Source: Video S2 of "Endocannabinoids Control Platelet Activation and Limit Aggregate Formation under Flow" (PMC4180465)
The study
The authors test whether the endocannabinoid anandamide affects the function of human platelets in the test tube and under flow. They also examine blood from volunteers who report using Cannabis sativa more than 4 times per week; its component THC acts on the same receptors as anandamide.

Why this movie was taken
It shows a perfusion experiment with whole blood from one representative Cannabis sativa consumer. A companion movie, Video S1, shows a control donor. Citrated whole blood, with the inhibitors PPACK and pentasaccharide added, is perfused over a glass coverslip coated with type I collagen at an arterial shear rate of 1600 per second; the methods give 5 min of perfusion. Single panel, differential interference contrast microscopy (40x lens for collagen surfaces), grey scale, with no fluorescent marker. The methods give recording at 1 frame per second; the movie is shown at 10 frames per second and has 400 frames. No clock is printed, and how the first frame relates to the start of perfusion is not stated. Scale bar 10 µm.

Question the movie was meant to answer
How do platelets in this donor's flowing blood behave on the collagen surface over time?

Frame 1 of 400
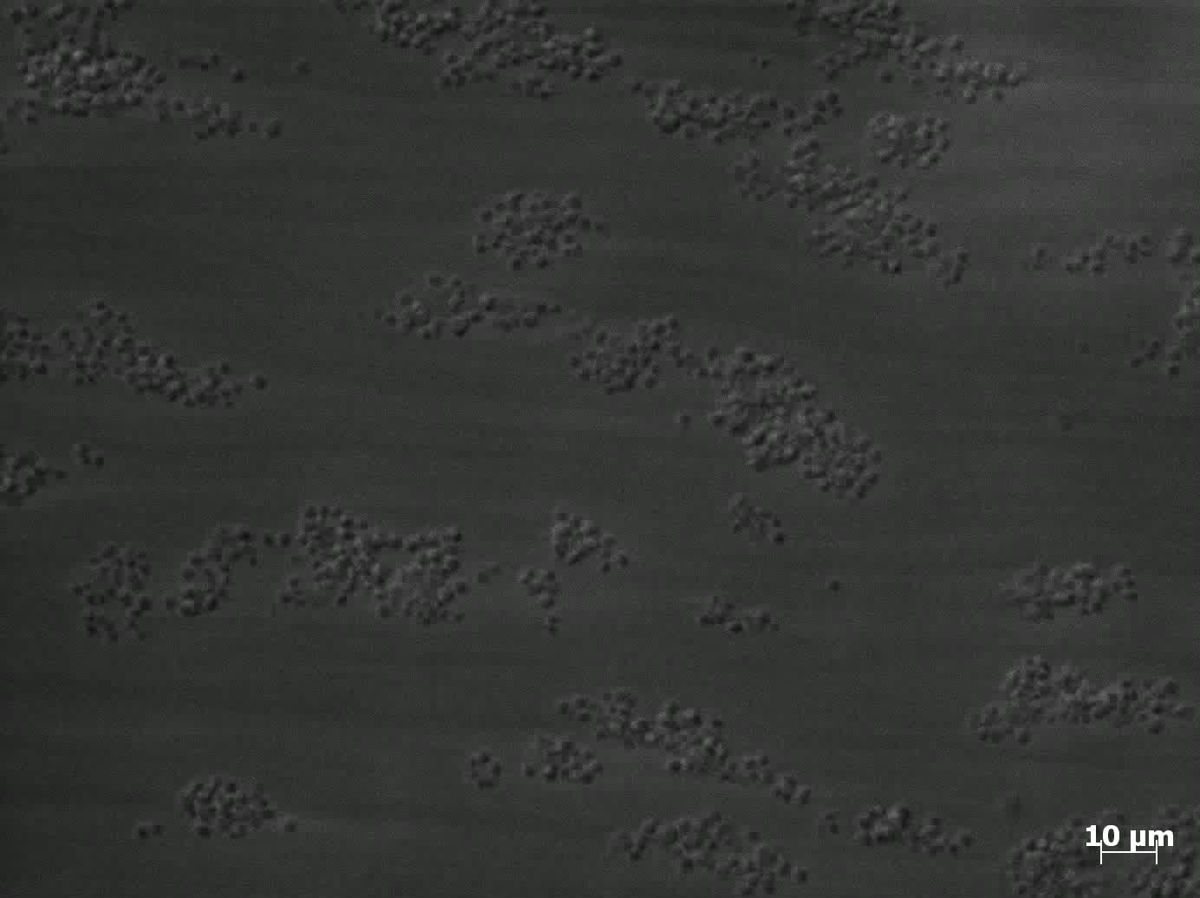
Platelets in this flowing whole blood are meeting collagen, the matrix they would meet in a torn artery wall. From other work, at 1600 per second plasma von Willebrand factor binds collagen and catches platelets through GPIb. Collagen then signals through GPVI and, with integrin α2β1, holds them firmly. Activated platelets release ADP and thromboxane A2, which switch αIIbβ3 on in neighbours so that they bind each other and build a thrombus. PPACK blocks thrombin and pentasaccharide blocks factor Xa, so fibrin should contribute little, and the test falls on platelet adhesion, activation and cohesion. The question is whether these steps differ in a donor regularly exposed to THC; this movie alone, without the control, cannot settle that.

Adhesion is already well under way, so perfusion probably began before this frame. Platelets, seen as bodies about 2–3 µm across, occupy separate islands of a few to over a hundred cells, with few singles between them. Many islands are drawn out roughly along the flow, whose axis shows in the faint streaks probably left by passing red cells. Most platelets remain individually distinct and rounded, with little sign of spreading, and the islands look shallow, perhaps one or a few layers. Whether they are firmly held or growing needs later frames.

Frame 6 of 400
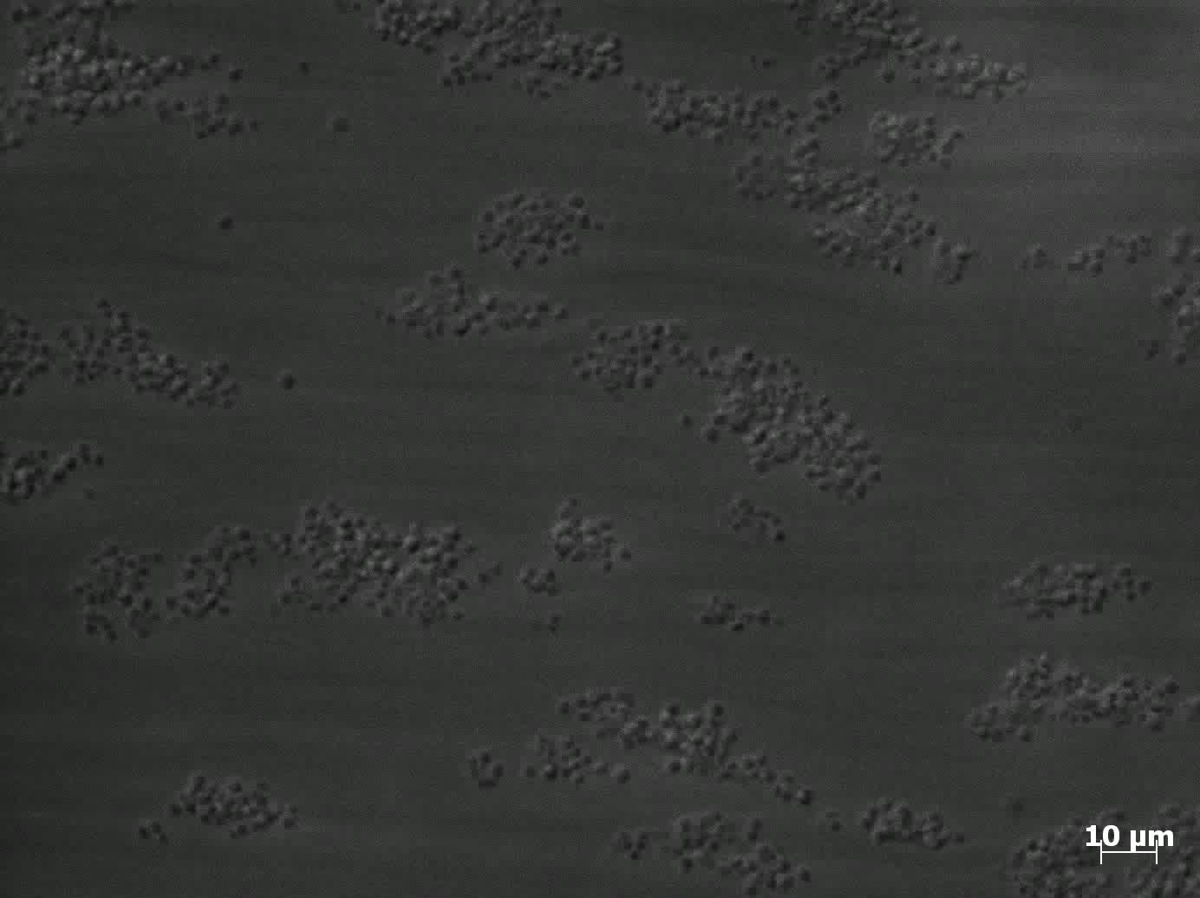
The islands are holding on the collagen, but platelets at their edges are still exchanging and creeping downstream, so capture has not everywhere become firm arrest. Over about five seconds, at the stated 1 frame per second, the large islands keep their places and outlines. By contrast, one platelet detached from the tail of an island and slid roughly 5 µm further along the flow, about 1 µm per second. Blood in the stream moves far faster, so this cell was probably tethered, with GPIb–von Willebrand factor bonds breaking and re-forming before integrins could lock it.

Several islands lengthen at the same end, suggesting which way is downstream, while a small cluster loses most of its trailing chain and a nearby single platelet disappears. A few new singles appear on open collagen. Weak cohesion at the edges through incompletely activated αIIbβ3 would fit, but this turnover is also normal at arterial shear, and net growth is not yet evident.

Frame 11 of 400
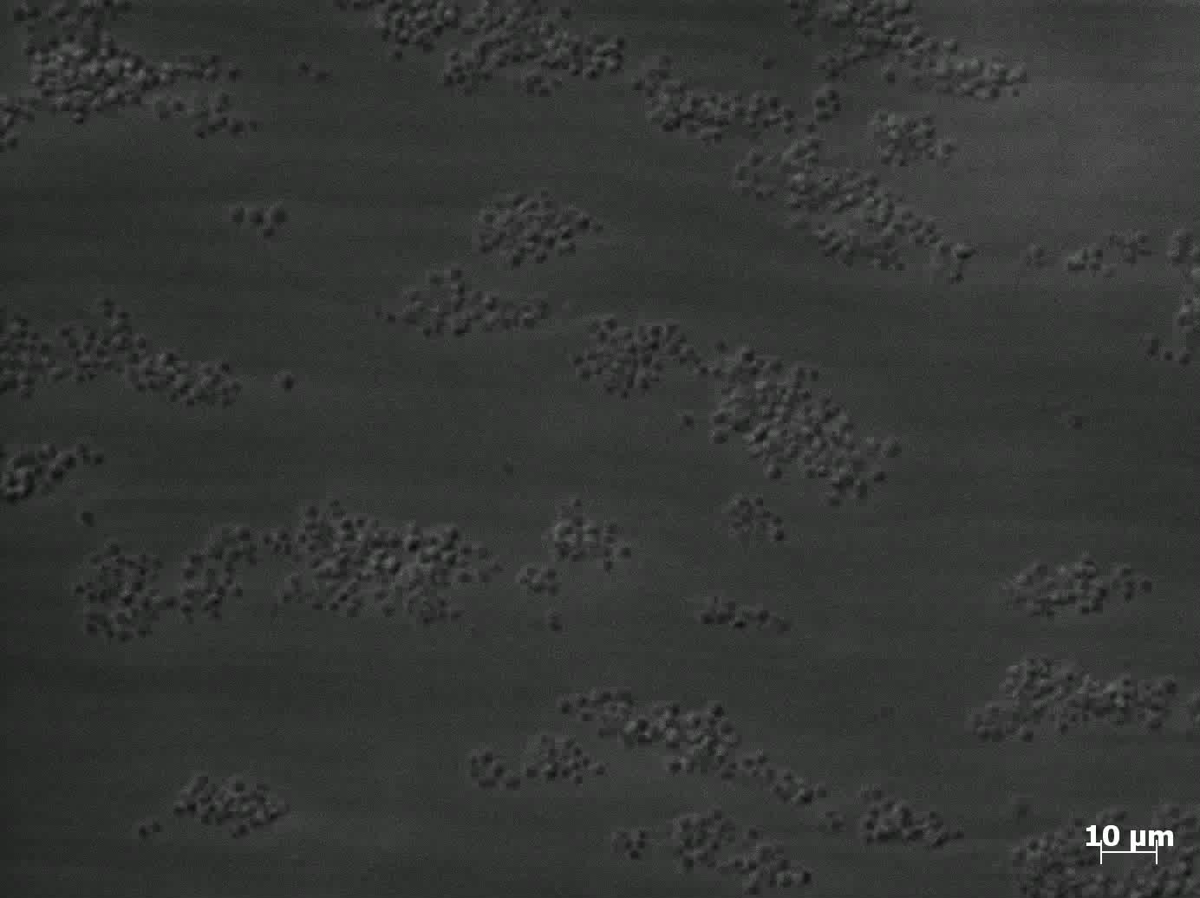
Platelets already on the collagen are now recruiting others, the first clear sign here of a new aggregate starting. A lone platelet on open collagen crept about 2 µm downstream over four seconds. A second then settled just downstream of it, and a second later there were four. Arrivals gathering there so quickly suggest that the first cell offered a sticky surface, probably through von Willebrand factor or newly active αIIbβ3, with some help from its slowed wake and perhaps released ADP. A small loose aggregate arriving piecemeal could look similar.

Established islands also gain: a short chain fills out into a rounder cluster, and gaps between neighbouring islands narrow as platelets lodge there. Losses continue, since one island sheds the tip of its tail, and another platelet appears on bare collagen for only a second or two before leaving. Attachment therefore remains selective and partly reversible. Local growth is now evident, but the large islands have barely changed, so strong overall thrombus growth is not yet shown.

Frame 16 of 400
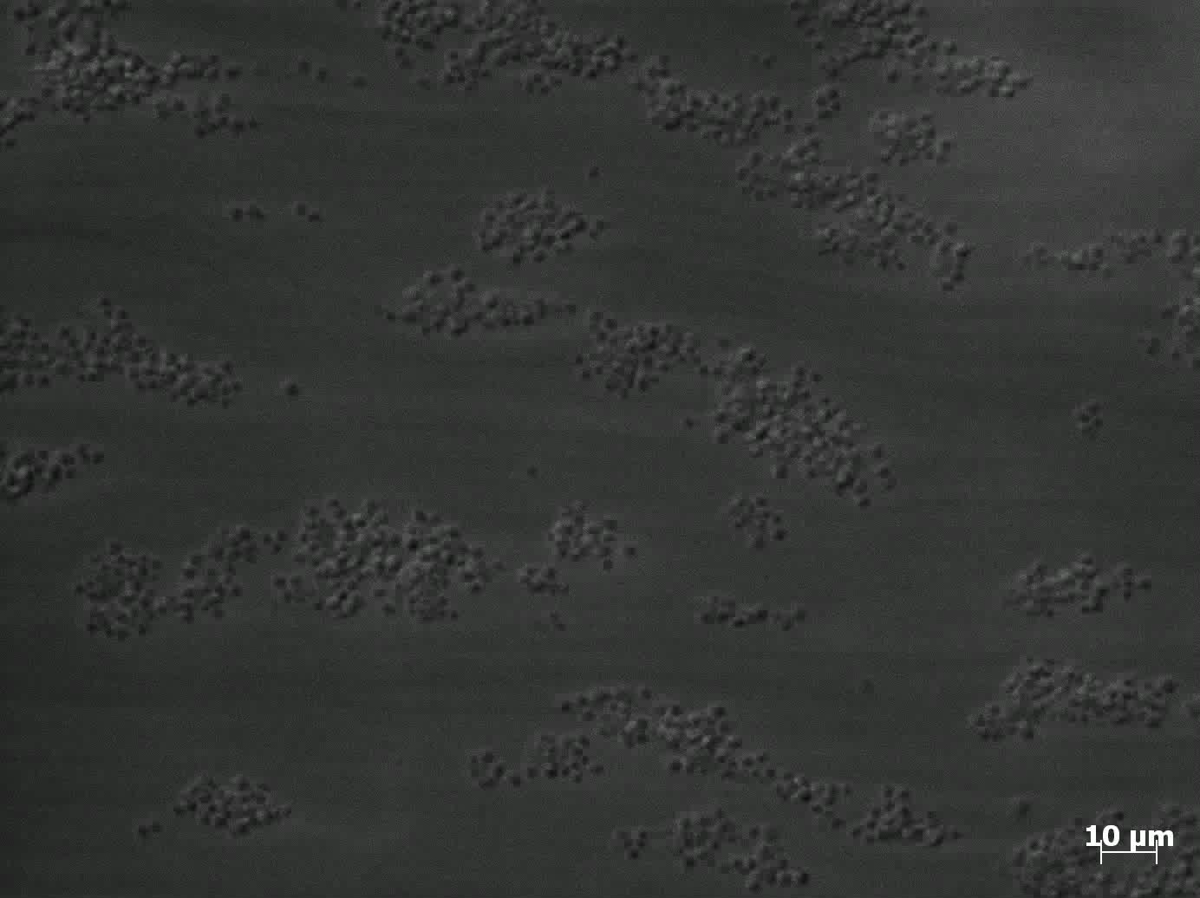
The new four-cell aggregate did not consolidate, so the platelets gathered there had not yet locked together. Its membership changed from second to second before it split into two pairs. The upstream pair stayed put while the other crept downstream, opening a gap of about 7 µm. GPIb–von Willebrand factor tethers would allow such creeping; αIIbβ3 bridges between the pairs were probably too few or too weak to resist the drag. My earlier reading of it as the start of an aggregate now looks premature.

The same recruitment is being tried elsewhere: a lone platelet on open collagen, far downstream, has become a cluster of three or four. Another single has crept about 1–2 µm and stayed, whereas one that had looked settled left within a second.

Established islands hold better, and platelets lodging at their ends narrow gaps along the flow. Growth is thus still mostly lateral and piecemeal, with no clear thickening of the islands.

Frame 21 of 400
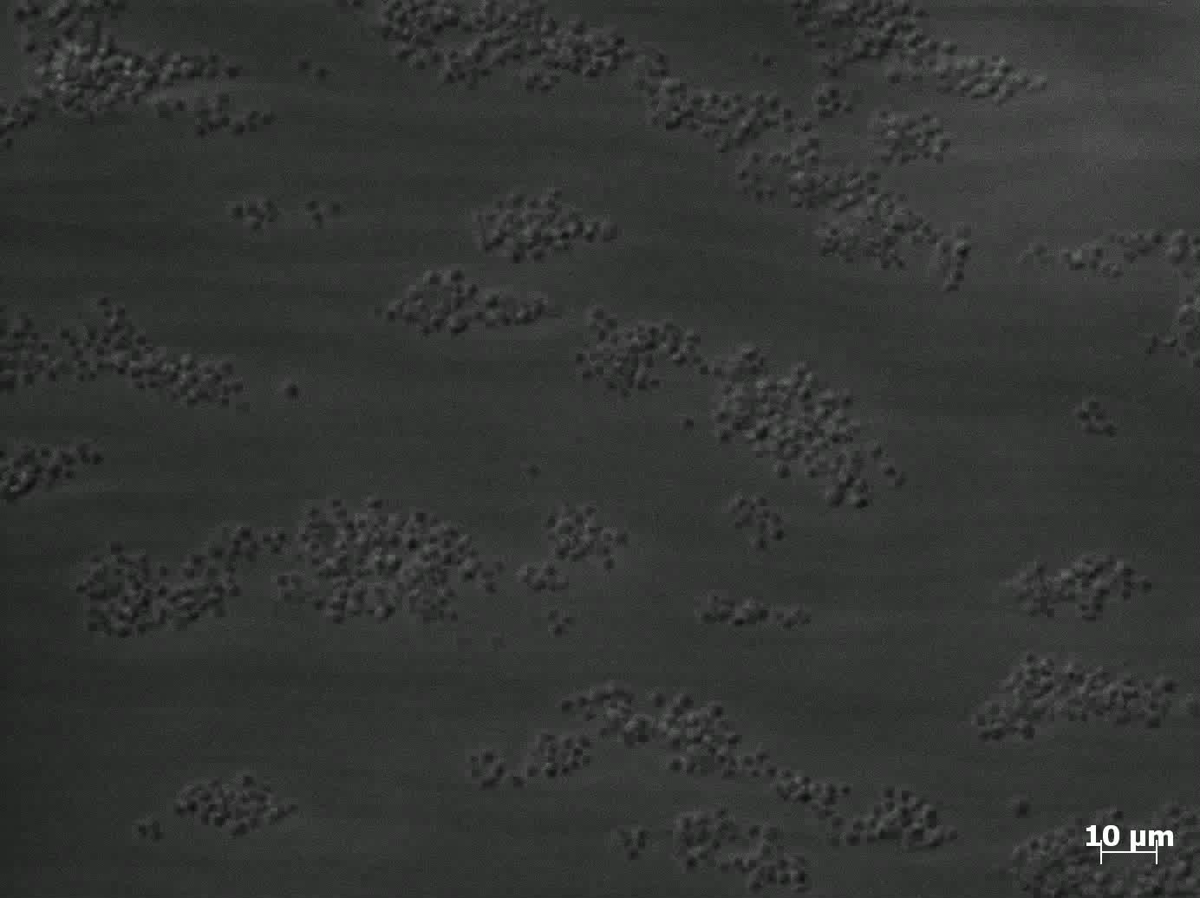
Platelets are now being captured mainly where others already sit, so the islands join and the small aggregates regain members. Both halves of the aggregate that had split are recruiting. The upstream group has roughly five platelets and the downstream one about three, even though the downstream group has crept another 2 µm or so. Failing to lock together therefore did not end this aggregate; each remnant still offers a sticky surface, probably activated αIIbβ3 and bound von Willebrand factor.

The clearest consolidation is between two established islands, where platelets lodge one after another in the gap until it is nearly bridged, while both islands hold their places. The distant small cluster also extends downstream, and one lone platelet stays fixed throughout, consistent with firm integrin arrest.

Losses continue, as one island sheds its tail tip and several singles leave open collagen. Growth still looks lateral; clear stacking is not evident.

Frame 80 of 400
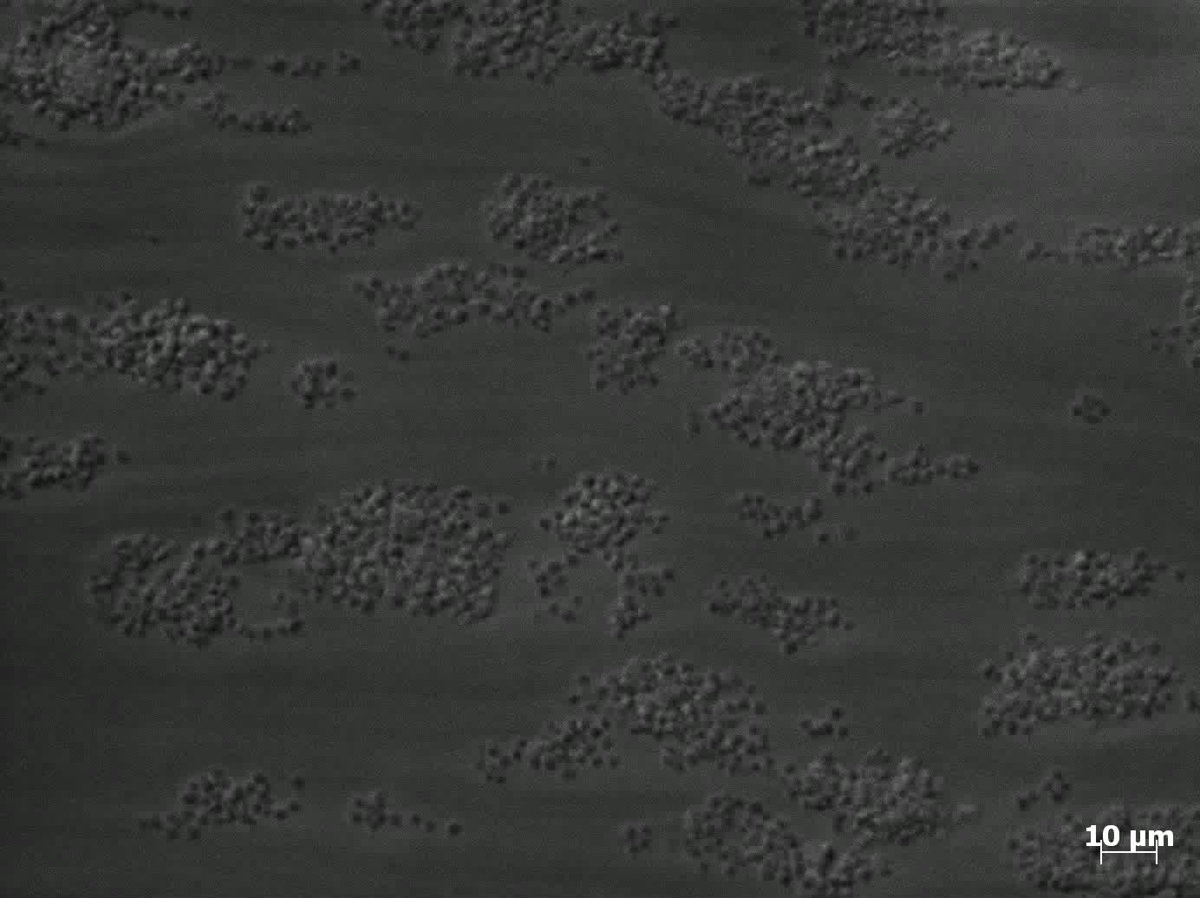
Activated platelets are now turning scattered footholds into lasting aggregates, so over this minute capture outpaces loss. The aggregate that had split was fused by about frame 56 and is now one island about 30 µm long, so its failure to lock together at frame 16 was only temporary. The platelet that slid from an island tail in the first seconds, then stopped, has gathered a compact cluster of about ten since frame 28, probably through ADP, thromboxane and newly active αIIbβ3. Firm arrest alone is not enough, because another fixed single has gained only one or two neighbours.

The largest island also spread by moving its own cells. Between about frames 48 and 66 a raised clump at its downstream flank pulled away from the cells behind it, shifted roughly 5 µm downstream and flattened into distinct platelets again. Its cell–cell bonds probably held while bonds beneath slipped.

Cohesion remains uneven: a loose bridge downstream of that island lasted about thirty seconds, then opened into a gap. The furthest-upstream island has a blurred, high-relief centre that may mean stacking, though DIC cannot measure height. Most platelets still look rounded, and much collagen stays bare.

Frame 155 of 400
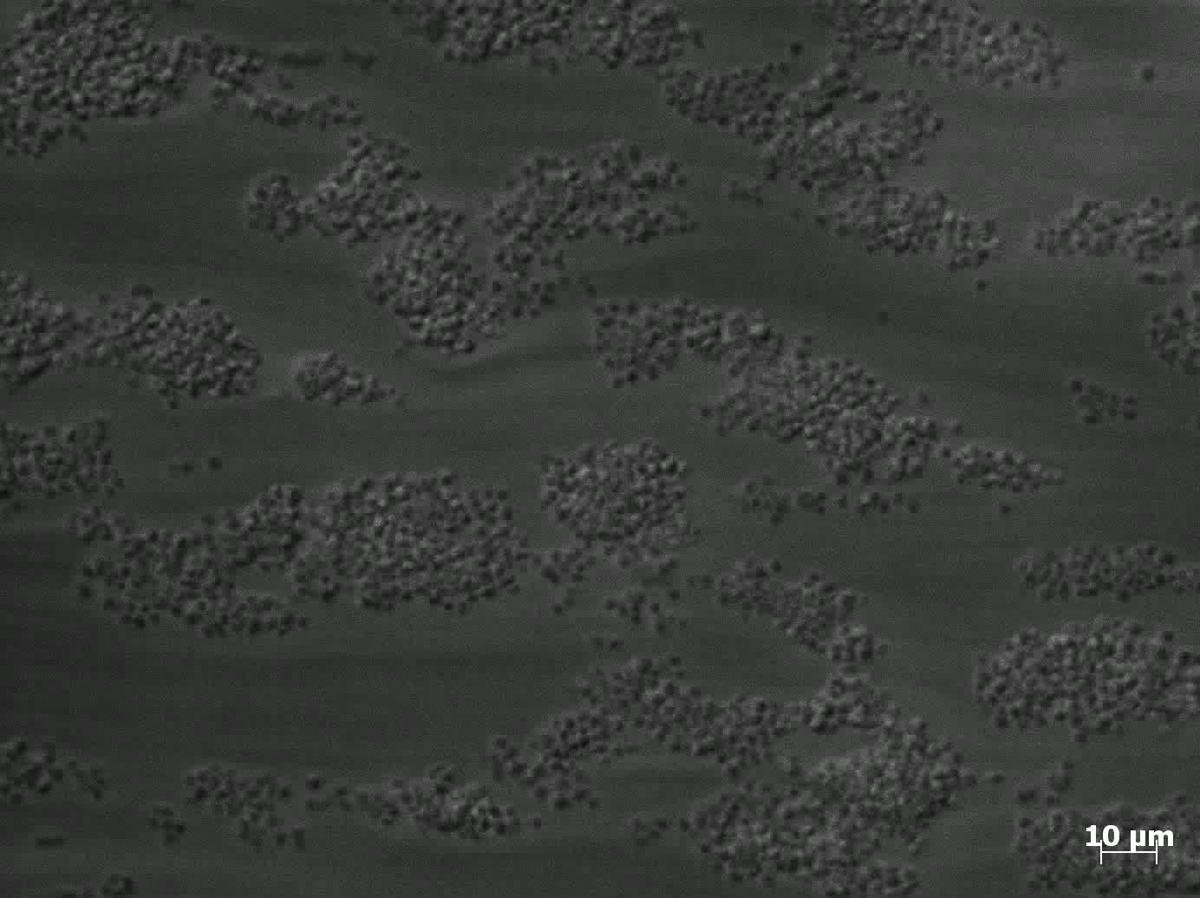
Platelet aggregates are now joining into larger networks, partly by new capture and partly because whole groups of bound platelets move downstream. Three neighbouring islands have fused into one branching aggregate, and the islands just downstream of them now form a nearly continuous chain.

The clearest event fills the last twenty seconds. A raised, blurred clump of perhaps 20–30 platelets crept along the downstream end of an island, slowly and then at roughly 1–2 µm per second. It settled in the space ahead, nearly joining three aggregates, and its cells became distinct again. Such a clump probably coheres through αIIbβ3 bridges, while its bonds to the layer beneath give way under shear. The island it left has thinned to a curved band, so some enlargement is redistribution.

The blurred centre seen at frame 80 in the furthest upstream island has likewise resolved into distinct platelets, weakening my suggestion of lasting stacking there. Coverage has grown, but durable thickening remains unproven.

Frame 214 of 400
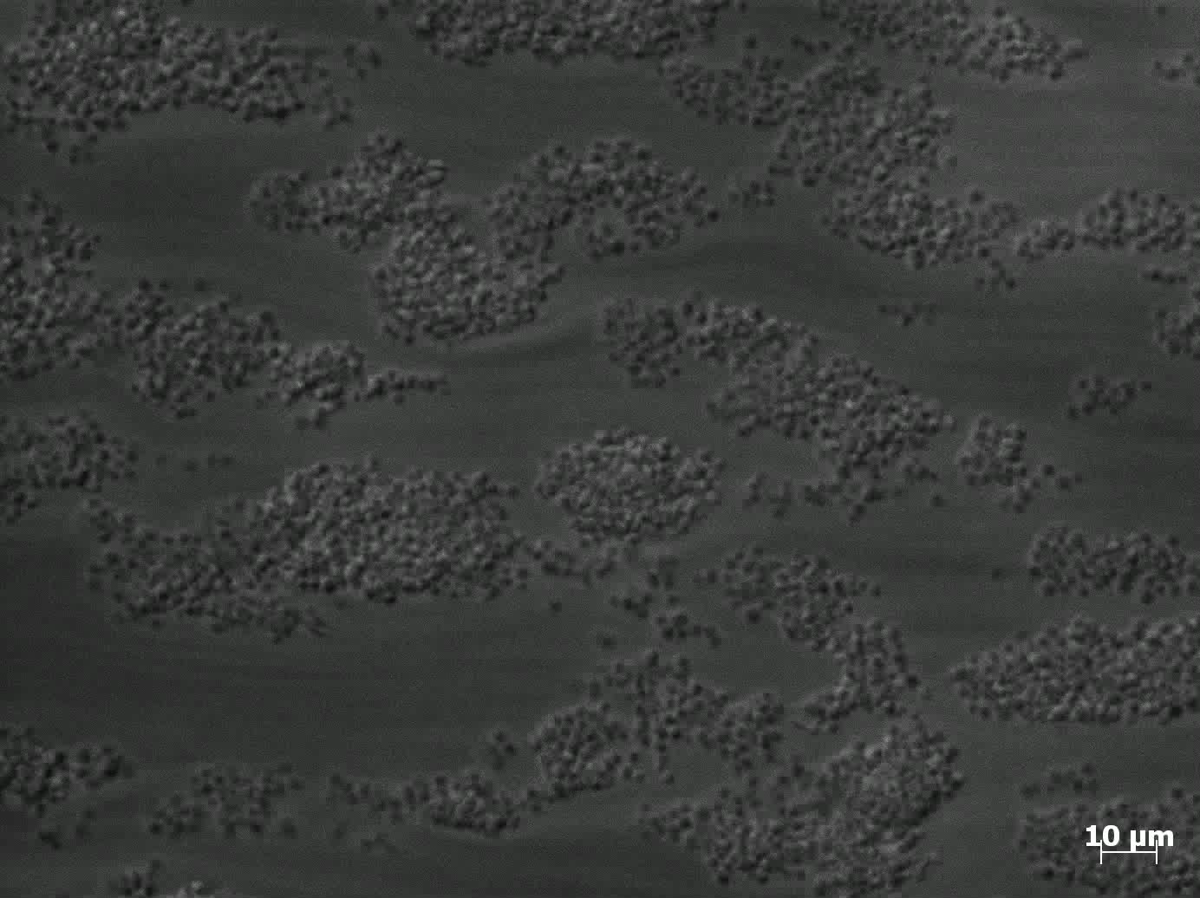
Platelet capture is still outpacing loss, but mostly at the edges and gaps of existing aggregates, so the thrombus is consolidating sideways more than colonising bare collagen. Over about a minute, the furthest-upstream aggregate absorbed its downstream chain, the large central island filled its internal hole, and the compact aggregate beside it widened from roughly 27 to 33 µm.

Two separate upstream islands are now joined. Downstream of them, platelets form a single-file tail that lengthens, sheds its tip within seconds and rebuilds, probably because these cells have few αIIbβ3 bridges and are pulled in line by shear.

The clump that had slid by frame 155 has held its new place, consistent with its bonds being renewed. Cohesion elsewhere is less secure: a nearby arched aggregate has loosened into patches, and a tail has separated into a compact cluster. Some crowded cores show stronger relief, possibly stacking, but most platelets remain individually distinct, and wide collagen lanes stay bare.

